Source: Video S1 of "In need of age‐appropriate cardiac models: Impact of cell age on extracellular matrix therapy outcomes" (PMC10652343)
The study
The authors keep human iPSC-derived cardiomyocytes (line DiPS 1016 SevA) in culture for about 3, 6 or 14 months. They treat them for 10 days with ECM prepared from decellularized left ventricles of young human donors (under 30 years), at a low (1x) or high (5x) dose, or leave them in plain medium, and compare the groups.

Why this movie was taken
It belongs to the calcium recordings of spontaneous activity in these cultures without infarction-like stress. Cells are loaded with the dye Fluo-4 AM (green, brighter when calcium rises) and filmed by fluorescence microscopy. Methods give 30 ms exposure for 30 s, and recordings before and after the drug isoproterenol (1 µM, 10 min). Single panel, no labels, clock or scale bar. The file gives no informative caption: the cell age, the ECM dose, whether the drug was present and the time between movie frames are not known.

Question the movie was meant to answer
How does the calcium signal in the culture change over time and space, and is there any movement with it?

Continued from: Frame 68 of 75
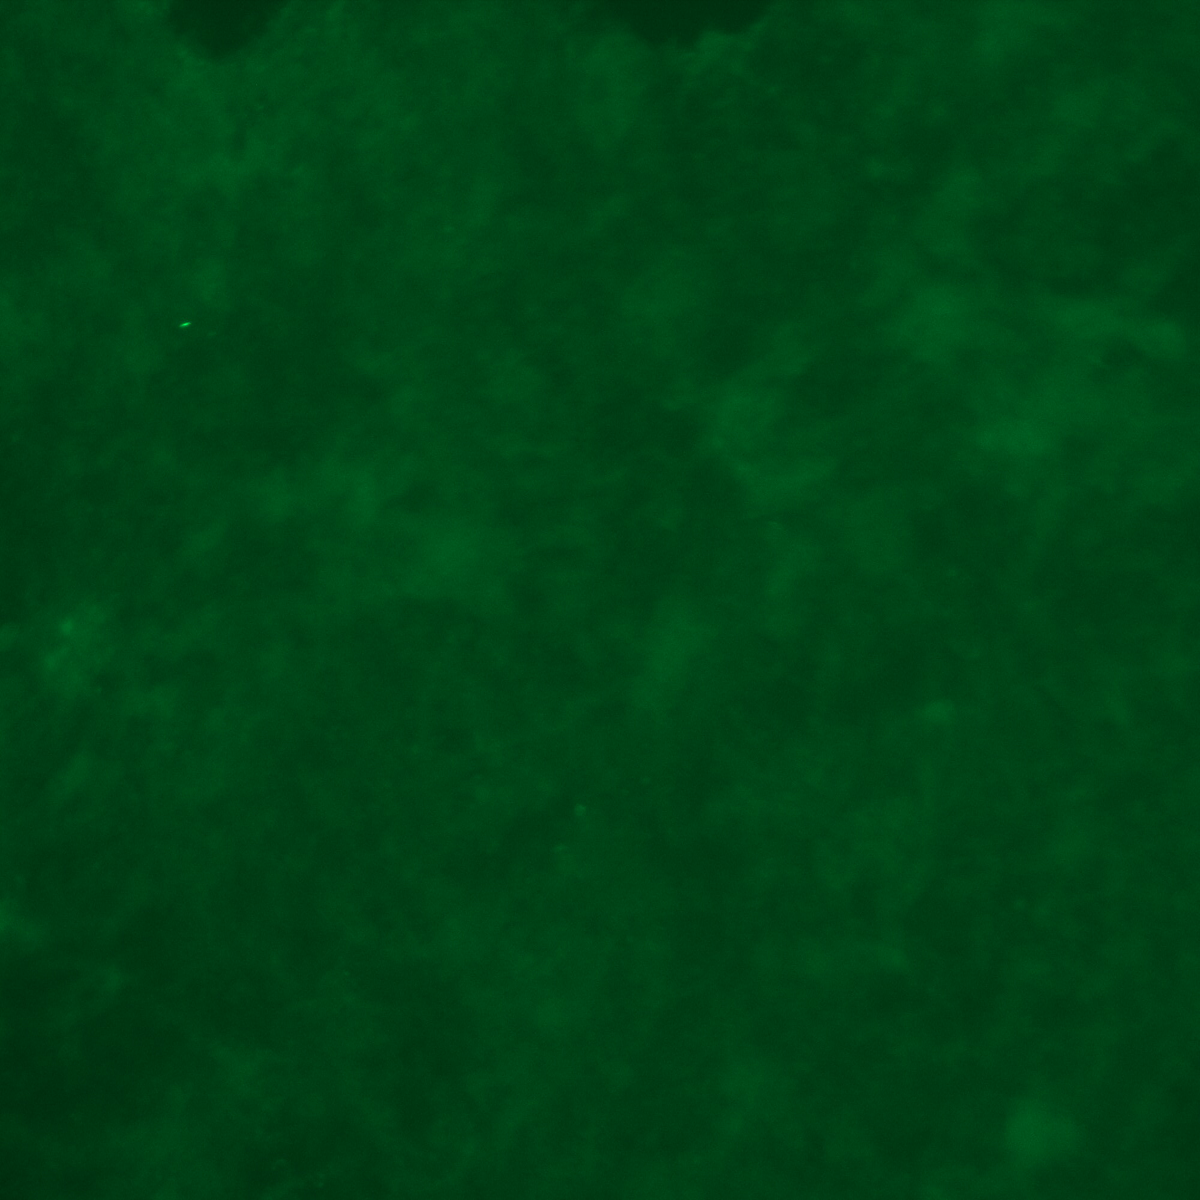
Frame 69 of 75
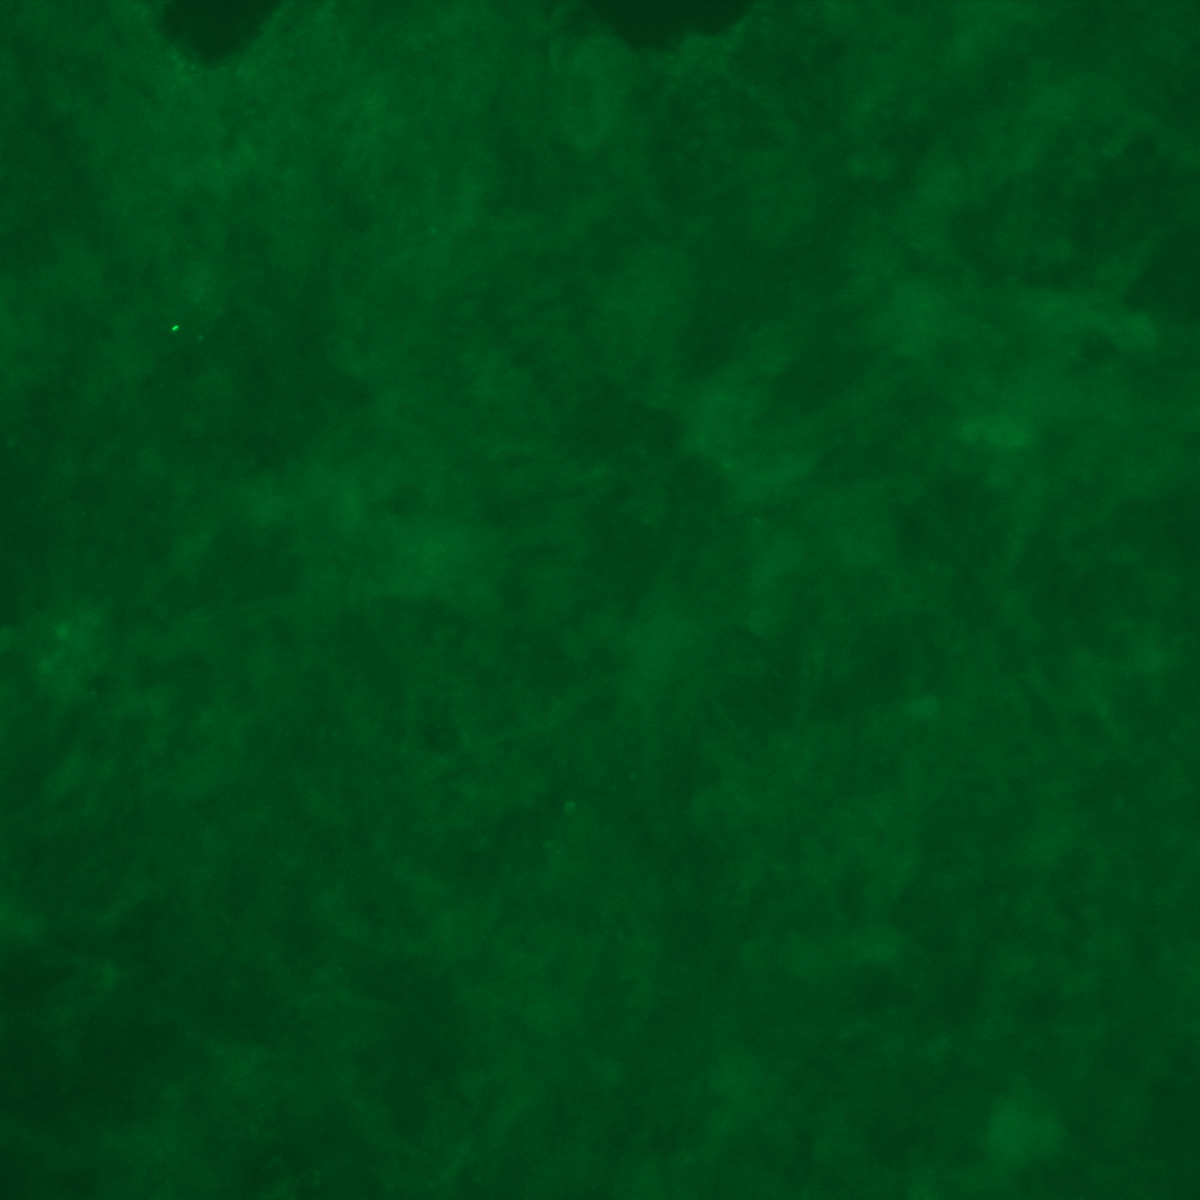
The fourth beat has moved into strong shortening, with crossbridges probably now converting the calcium rise into force. The far flank moves toward the near flank by about 1.6% of the field width, mid-sheet by a little over 1% and the near flank by half a percent or less, so the sheet shortens by roughly 1.5% in this step. Tissue beside the gaps moves inward while some deeper cells edge the other way. The strongest local shrinkage is again in one patch of the near flank, close to where the calcium rise was most advanced. The sheet appears to draw toward this patch, with junctions and matrix redistributing its force, so small movement there does not mean weak contraction.

Fluo-4 gains the last third of its rise, broadly and without a front. Tissue drawn together should thicken slightly, so thickening could explain some of this late gain, but not the main rise before it, which began with the sheet at rest.

Timing, size and pattern match the previous beat 16 frames earlier, and the calcium rise again stands about 27% above rest, so neither contraction nor the transient shows visible weakening.

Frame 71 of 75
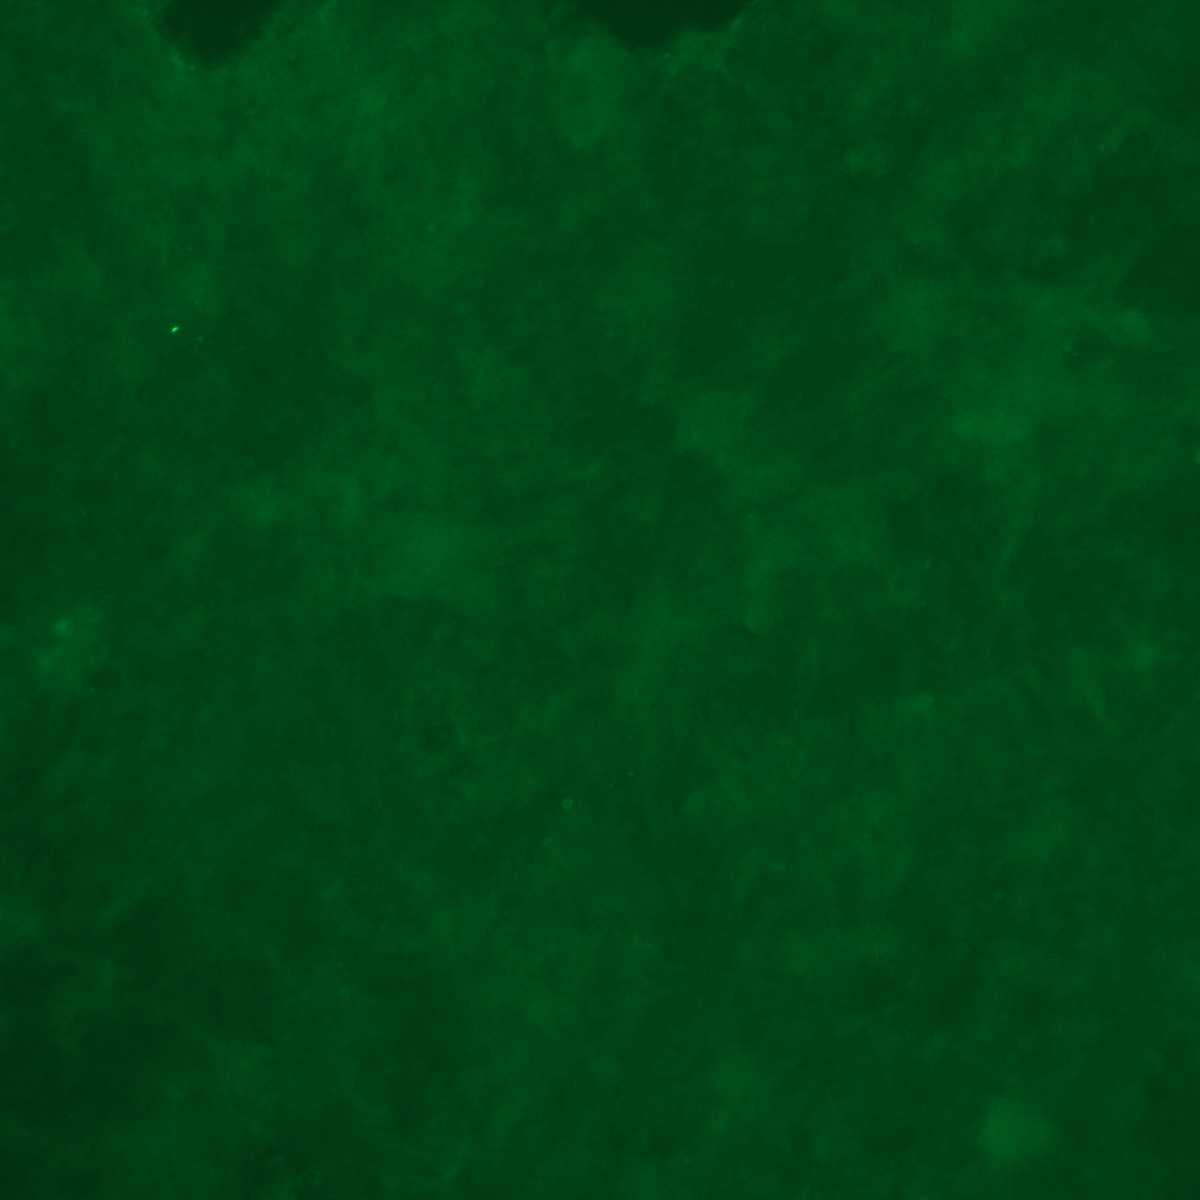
The fourth beat reaches peak shortening, and calcium falls while the cells are held short. In the first step the far flank moves another half a percent or so of the field width toward the near flank and mid-sheet somewhat less, while Fluo-4 stays almost at its peak. In the second step motion nearly stops: everything edges outward by a barely measurable amount, the first hint of rebound. Tissue beside the gaps almost holds its inward position. Crossbridge force is probably now balanced by stretched matrix, neighbouring cells and attachments, so a halt in motion need not mean force has ended.

Fluo-4 loses about a quarter of its rise during this hold, across the sheet and without a front. Because the tissue barely moves then, thinning cannot explain much of it; fine mid-sheet specks also sharpen as the diffuse signal falls, which argues against simple defocus. SERCA and the sodium-calcium exchanger are probably removing calcium before enough crossbridges detach to allow real lengthening. In isolated heart myofibrils, too, force decays slowly at constant sarcomere length after calcium has been lowered (PMC7932984).

The hold comes 16 frames after the previous one.

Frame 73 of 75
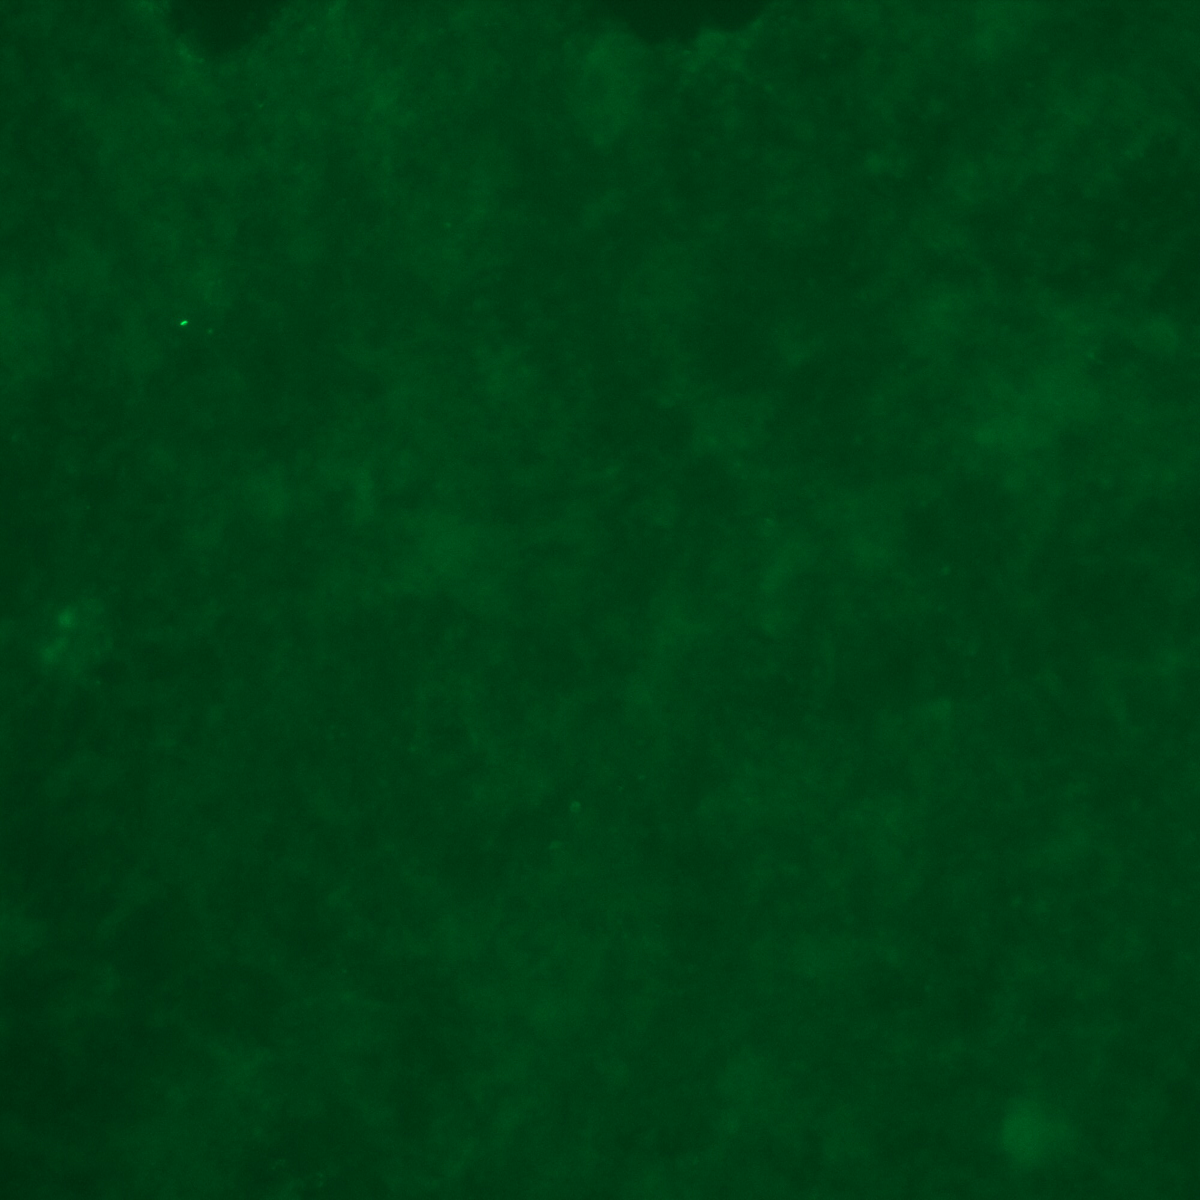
The fourth beat has entered relaxation: the cardiomyocytes give up the shortening they were holding and the sheet lengthens. The far flank moves outward by about 2% of the field width, mid-sheet by a little over 1% and the near flank by about half a percent, in two steps of roughly equal size. Tissue beside the gaps on the near side retreats toward the margin while deeper cells shift slightly the other way. Crossbridges are probably detaching across the sheet, while stretched titin and matrix supply the recoil.

Fluo-4 falls further at each step, without a front, and patches fade as they travel with the tissue. It was already falling during the nearly motionless hold, so lengthening again follows calcium decline. The near-flank speck stays compact and bright, which argues against weaker illumination, although thinning or defocus of the softening texture may add to the dimming.

The rebound comes 16 frames after the third beat's, so relaxation keeps the same rhythm. Neither calcium nor length has reached diastole.

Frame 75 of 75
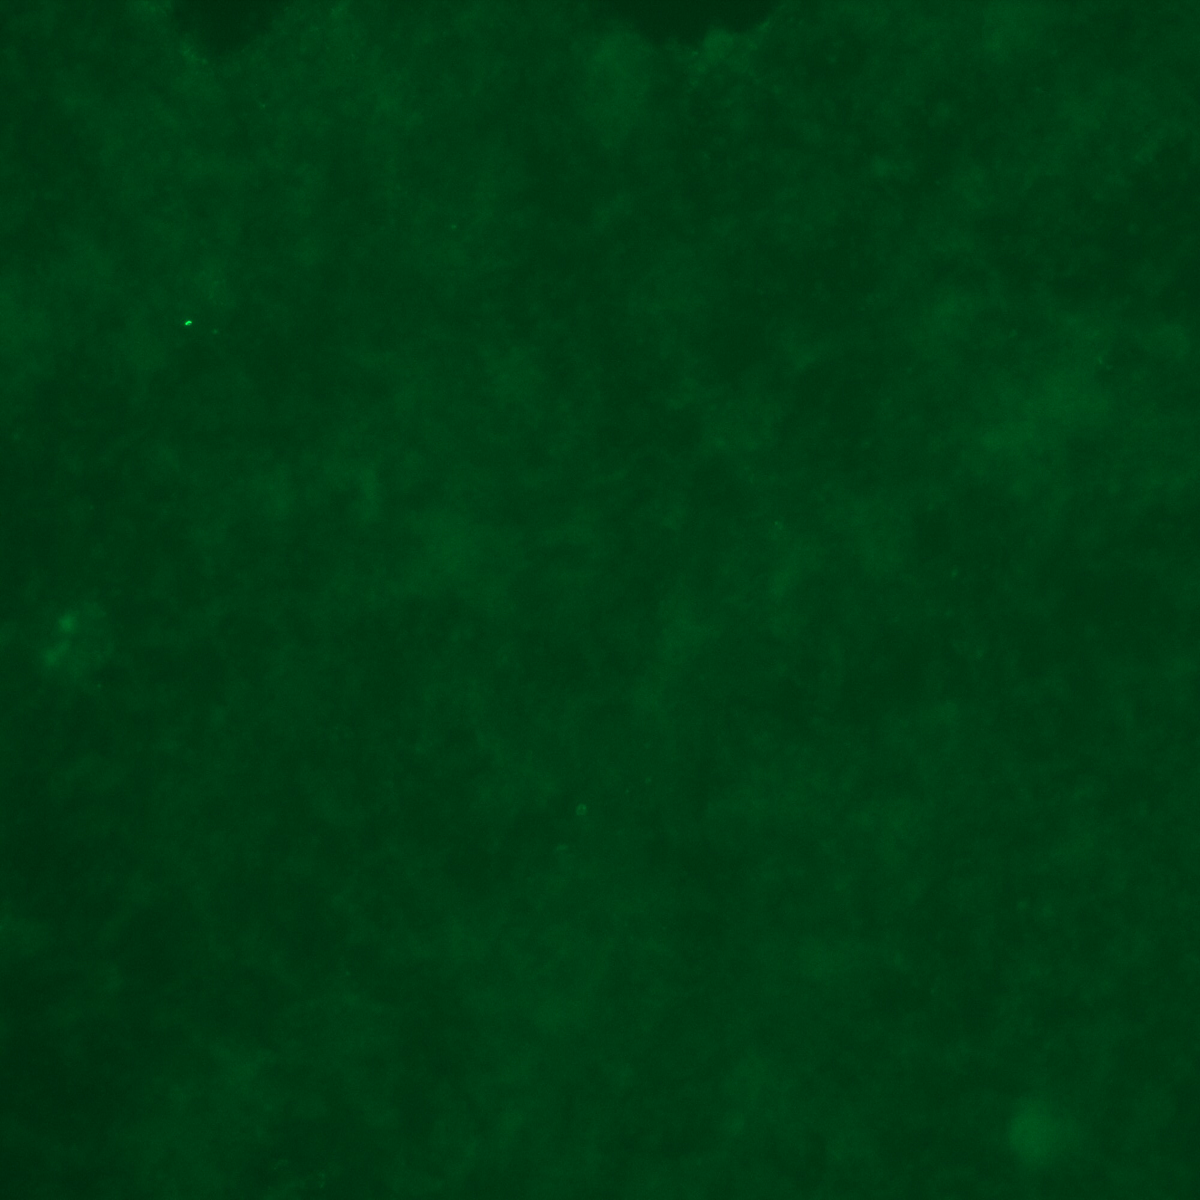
The fourth beat is nearing the end of relaxation as the recording stops. Mid-sheet and the far flank move outward another half a percent or more of the field width and the near flank about half as far, mostly in the first step. Motion slows again as probably few force-bearing crossbridges remain and elastic recoil comes into balance with drag. Fluo-4 keeps fading across the sheet without a front, even in the slower second step. This fits SERCA and the sodium-calcium exchanger still clearing calcium. Bleaching could add to the fade, and this beat's diastolic plateau is not recorded. The oval cell between mid-sheet and the far flank faintly brightens in the last frame while its surroundings fade, so it may be starting another out-of-phase release.

Across the recording, calcium rises throughout the coupled sheet within two or three frames, shortening follows, and calcium begins to fall before the cells lengthen, at a steady interval of about 16 frames. The movie thus shows regular excitation-contraction coupling in the sheet, with local calcium release that ignores the common rhythm. Without the frame interval and treatment it cannot give a beat rate or reveal an effect of age, ECM or isoproterenol.

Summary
In this sheet of human iPSC-derived cardiomyocytes, a spontaneous action potential probably spreads through gap junctions. Calcium entry then triggers sarcoplasmic reticulum release, and crossbridges shorten the cells. SERCA and the sodium-calcium exchanger remove the calcium. The movie shows only the Fluo-4 signal and the motion; the molecular steps come from other work.

The notes cover four beats in frames 21 to 75; an earlier, similar beat starts at frame 5. The steep rise falls at frames 21, 36, 52 and 68, with a faint start already at 67, so the interval is close to 16 frames. Each rise takes two to three frames and lifts Fluo-4 by 26-27%, unchanged from beat to beat while the resting level drifts down slowly, probably by bleaching. Shortening is strongest one frame after the steep rise and peaks at about frames 23, 38-39, 54 and 70. Fluo-4 is at or just past its peak then, and falls during the brief hold. Lengthening follows, then about five quiet frames of diastole. The fourth beat is still relaxing at frame 75.

One oval cell-sized spot between mid-sheet and the far flank also lights up on its own in diastole (around frames 15, 31, 51 and 63), without moving or recruiting its neighbours.

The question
The movie answers this partly. In time, calcium rises abruptly and falls gradually with a steady rhythm (declines at 23-30, 39-46, 55-62 and 71-75). Movement is clear: cells converge at frames 22, 37, 53 and 69, and lengthen at 24-26, 40-42, 56-58 and 72-73; the far flank travels nearly 3% of the field width. Unequal flanks and the inward pull by the gaps argue against stage drift. At frame 67 calcium rises before anything moves. In space, the rise is sheet-wide but uneven. The near flank is slightly further along than mid-sheet in every upstroke, but no sharp front or origin is resolved. Only the out-of-phase spots can be told apart from the sheet. The paper's other movie shows a different field beating every 4-5 frames, but without frame intervals and treatments the two cannot be compared as rates, nor tied to age, ECM or isoproterenol.

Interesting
1. The oval cell releases calcium out of phase (frames 29-32, 50-51, 62-65), by up to about a quarter of its resting signal; the bright zone slides along it, in opposite directions on different occasions. A second, fainter spot does so at 62-66. Spontaneous ryanodine-receptor release, as in isolated cardiomyocytes (PMC3911966), or a poorly coupled non-muscle cell could explain it. The events are certain; their cause is not. Fast confocal imaging with troponin and connexin-43 staining, and a ryanodine-receptor blocker, would test this.

2. Tissue at similar displacement has clearly less Fluo-4 signal during relaxation than during shortening (frame 56 against 53). Slow crossbridge detachment, which dominates early relaxation in isolated myofibrils (PMC7932984), could sustain shortening, although dye kinetics or focus could contribute. Confidence is moderate. Faster imaging with force measurement, with and without a myosin inhibitor such as blebbistatin, would separate these.

3. The near flank moves least in every beat, yet one patch in it shrinks by roughly a tenth in area, against under 3% on average (frames 37-38 and 69-70), and the calcium onset at frame 67 is strongest there. It may be a strongly contracting or early-firing focus toward which the sheet is drawn, and not simply an anchored edge. The pattern is certain; its cause is not. Faster calcium or voltage mapping and traction-force microscopy would distinguish these.

